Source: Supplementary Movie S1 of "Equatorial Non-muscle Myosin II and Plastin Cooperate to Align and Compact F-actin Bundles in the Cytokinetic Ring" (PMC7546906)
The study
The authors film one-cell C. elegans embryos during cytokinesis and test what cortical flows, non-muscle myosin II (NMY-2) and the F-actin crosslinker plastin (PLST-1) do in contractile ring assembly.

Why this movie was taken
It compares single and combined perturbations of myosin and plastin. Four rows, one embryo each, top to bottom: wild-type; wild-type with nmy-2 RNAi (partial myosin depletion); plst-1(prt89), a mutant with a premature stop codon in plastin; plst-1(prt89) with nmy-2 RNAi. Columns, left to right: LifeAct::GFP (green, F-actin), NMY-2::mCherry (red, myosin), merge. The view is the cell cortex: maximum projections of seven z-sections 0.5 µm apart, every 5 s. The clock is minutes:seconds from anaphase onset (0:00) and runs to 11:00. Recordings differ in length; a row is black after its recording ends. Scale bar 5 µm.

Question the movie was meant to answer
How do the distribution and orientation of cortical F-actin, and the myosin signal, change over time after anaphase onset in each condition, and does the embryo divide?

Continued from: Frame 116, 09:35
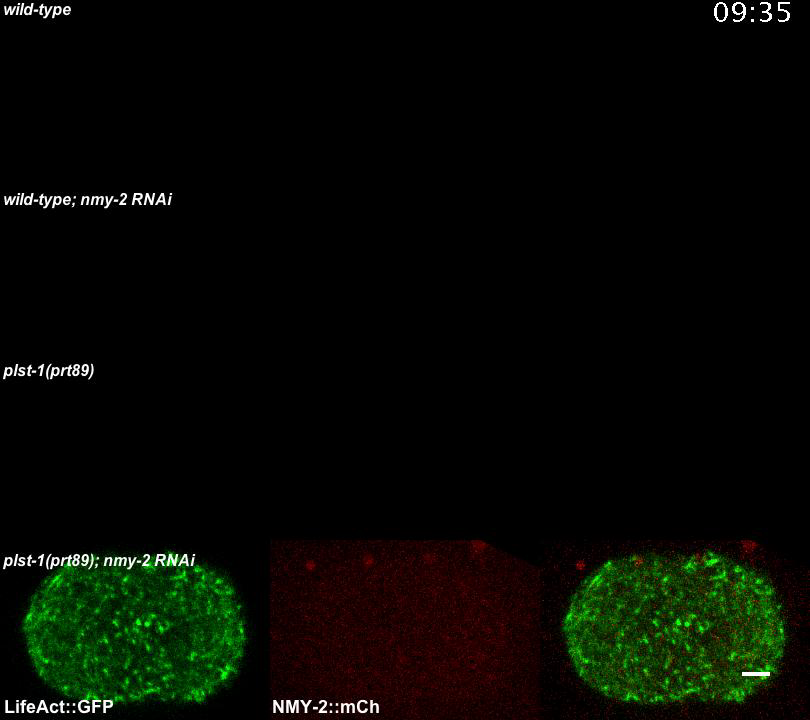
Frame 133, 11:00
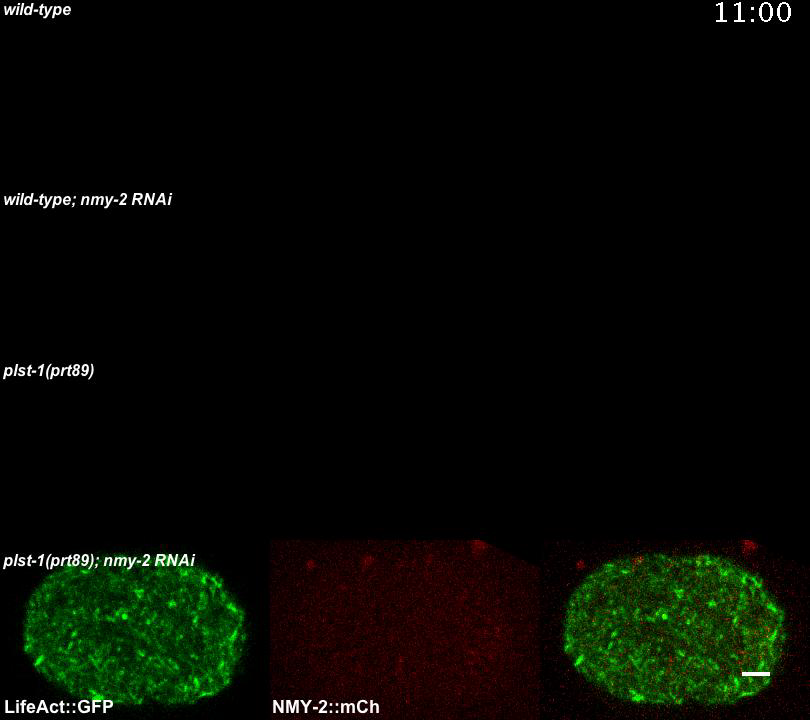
The doubly perturbed embryo ends the recording as one undivided cell, its cortex still turning over actin but no longer building a ring. At 10:05, as the cortex comes back into focus, a few clusters line up in a short transverse strand just posterior to mid-embryo, so the exact start is uncertain. The strand loosens by 10:20, leaves only a faint streak at 10:30 and is lost among scattered clusters by 10:45. NMY-2 stays at diffuse background throughout, so this brief alignment probably reflects local actin assembly or another crosslinker, although undetectably low motor is possible. A shallow one-sided dip lingers until about 10:15; by 11:00 the outline is close to a smooth oval, with curved bundles remaining near the posterior edge.

Across the movie, either partial motor loss or plastin loss alone still allowed a deep cleft, whereas the combination gave only a shallow, temporary one. Plastin probably lets scarce motor pull coherently around the equator, and ample motor can compensate for poor connectivity. With one embryo per condition and only cortical views, the movie cannot show how often this happens, and it does not follow final ring closure in the others.

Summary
The embryo divides by turning its actin cortex into a contractile ring: NMY-2 pulls on filaments, and plastin probably links them so that the pull spreads. At 0:00 F-actin is clearly anterior in wild type and after nmy-2 RNAi, raggedly so in plst-1(prt89), and unpolarized in the double perturbation. By 1:25 every cortex has equatorial F-actin, carried partly into view by rotation in both plastin mutants. Wild type then aligns filaments, gathers NMY-2 from 1:30 to 1:40 and furrows from about 2:10 as its cortex rotates and flows inward. The nmy-2 RNAi embryo aligns about as well by 2:00, with motor that peaks later (3:00), and plst-1(prt89) furrows despite loosening its early band. All three have deep clefts by 3:55.

The doubly perturbed embryo loses its first band by 2:50, yet recruits NMY-2 to the equator. A new actin bundle forms beside the motor by 4:50. Shallow notches start at about 4:25 to 4:55, reach 2 to 3 µm near 5:30 as the bundle splays, and are almost gone by 6:45 while NMY-2 clumps. Cortex then converges on the equator without a furrow. The motor is reduced to a trace by 9:25, leaving one undivided cell at 11:00.

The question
The movie answers this partly. It clearly shows anterior actomyosin giving way to an equatorial ring in wild type, and deep clefts with either single perturbation (0:00 to 3:55). It also clearly shows the double perturbation failing: misplaced actin and motor at 3:55, near overlap at 4:55, a motor clump without a furrow at 6:45, and one cell at 11:00. Transverse alignment rises steadily in wild type and, with little delay, after nmy-2 RNAi. In plst-1(prt89) it peaks early, halves by 1:30 and recovers by 3:00; in the double perturbation it reverses to long-axis bundles by 2:40, returns around 4:00 and is lost by 5:20. Inflow toward the furrow is fastest in wild type and slow after nmy-2 RNAi. This supports cooperation between motor and crosslinking. There is one embryo per condition, NMY-2 brightness may not be comparable between rows, and ring closure lies outside the view, so complete division is not shown.

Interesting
First, the doubly perturbed embryo's NMY-2 foci coarsen into a one-sided clump as its furrow relaxes (5:15 to 6:45). Equatorial cortex drifts the same way at 3 to 5 µm/min, so rotation carries part of the zone aside, while poor connections around the circumference may let foci collapse. Confidence is moderate. Whole-embryo light-sheet imaging with a RhoA sensor would separate collapse, rotation and lost signal.

Second, both plastin mutants rotate quickly, in opposite directions, before 1:00, whereas wild type rotates later (1:40 to 2:20) and the nmy-2 RNAi embryo hardly at all. This helps to explain their early bands and means that these bands need not show faster reorientation. Confidence is high for rotation and low for any link to plastin, since compression also changes rotation (PMC6803361). Many embryos mounted without compression, with graded plastin depletion, would test it.

Third, the doubly perturbed embryo's posterior cortex flows to the equator at about 6 µm/min from 6:30 to 8:00, thickening a posterior actin mesh with a sharp limit, yet no furrow forms; the flow stops as NMY-2 disappears. Inflow may be insufficient without a continuous ring. Confidence is moderate for the flow and low for its cause. Ablating the motor clump, and depleting formin CYK-1 or Arp2/3, would show what drives it.

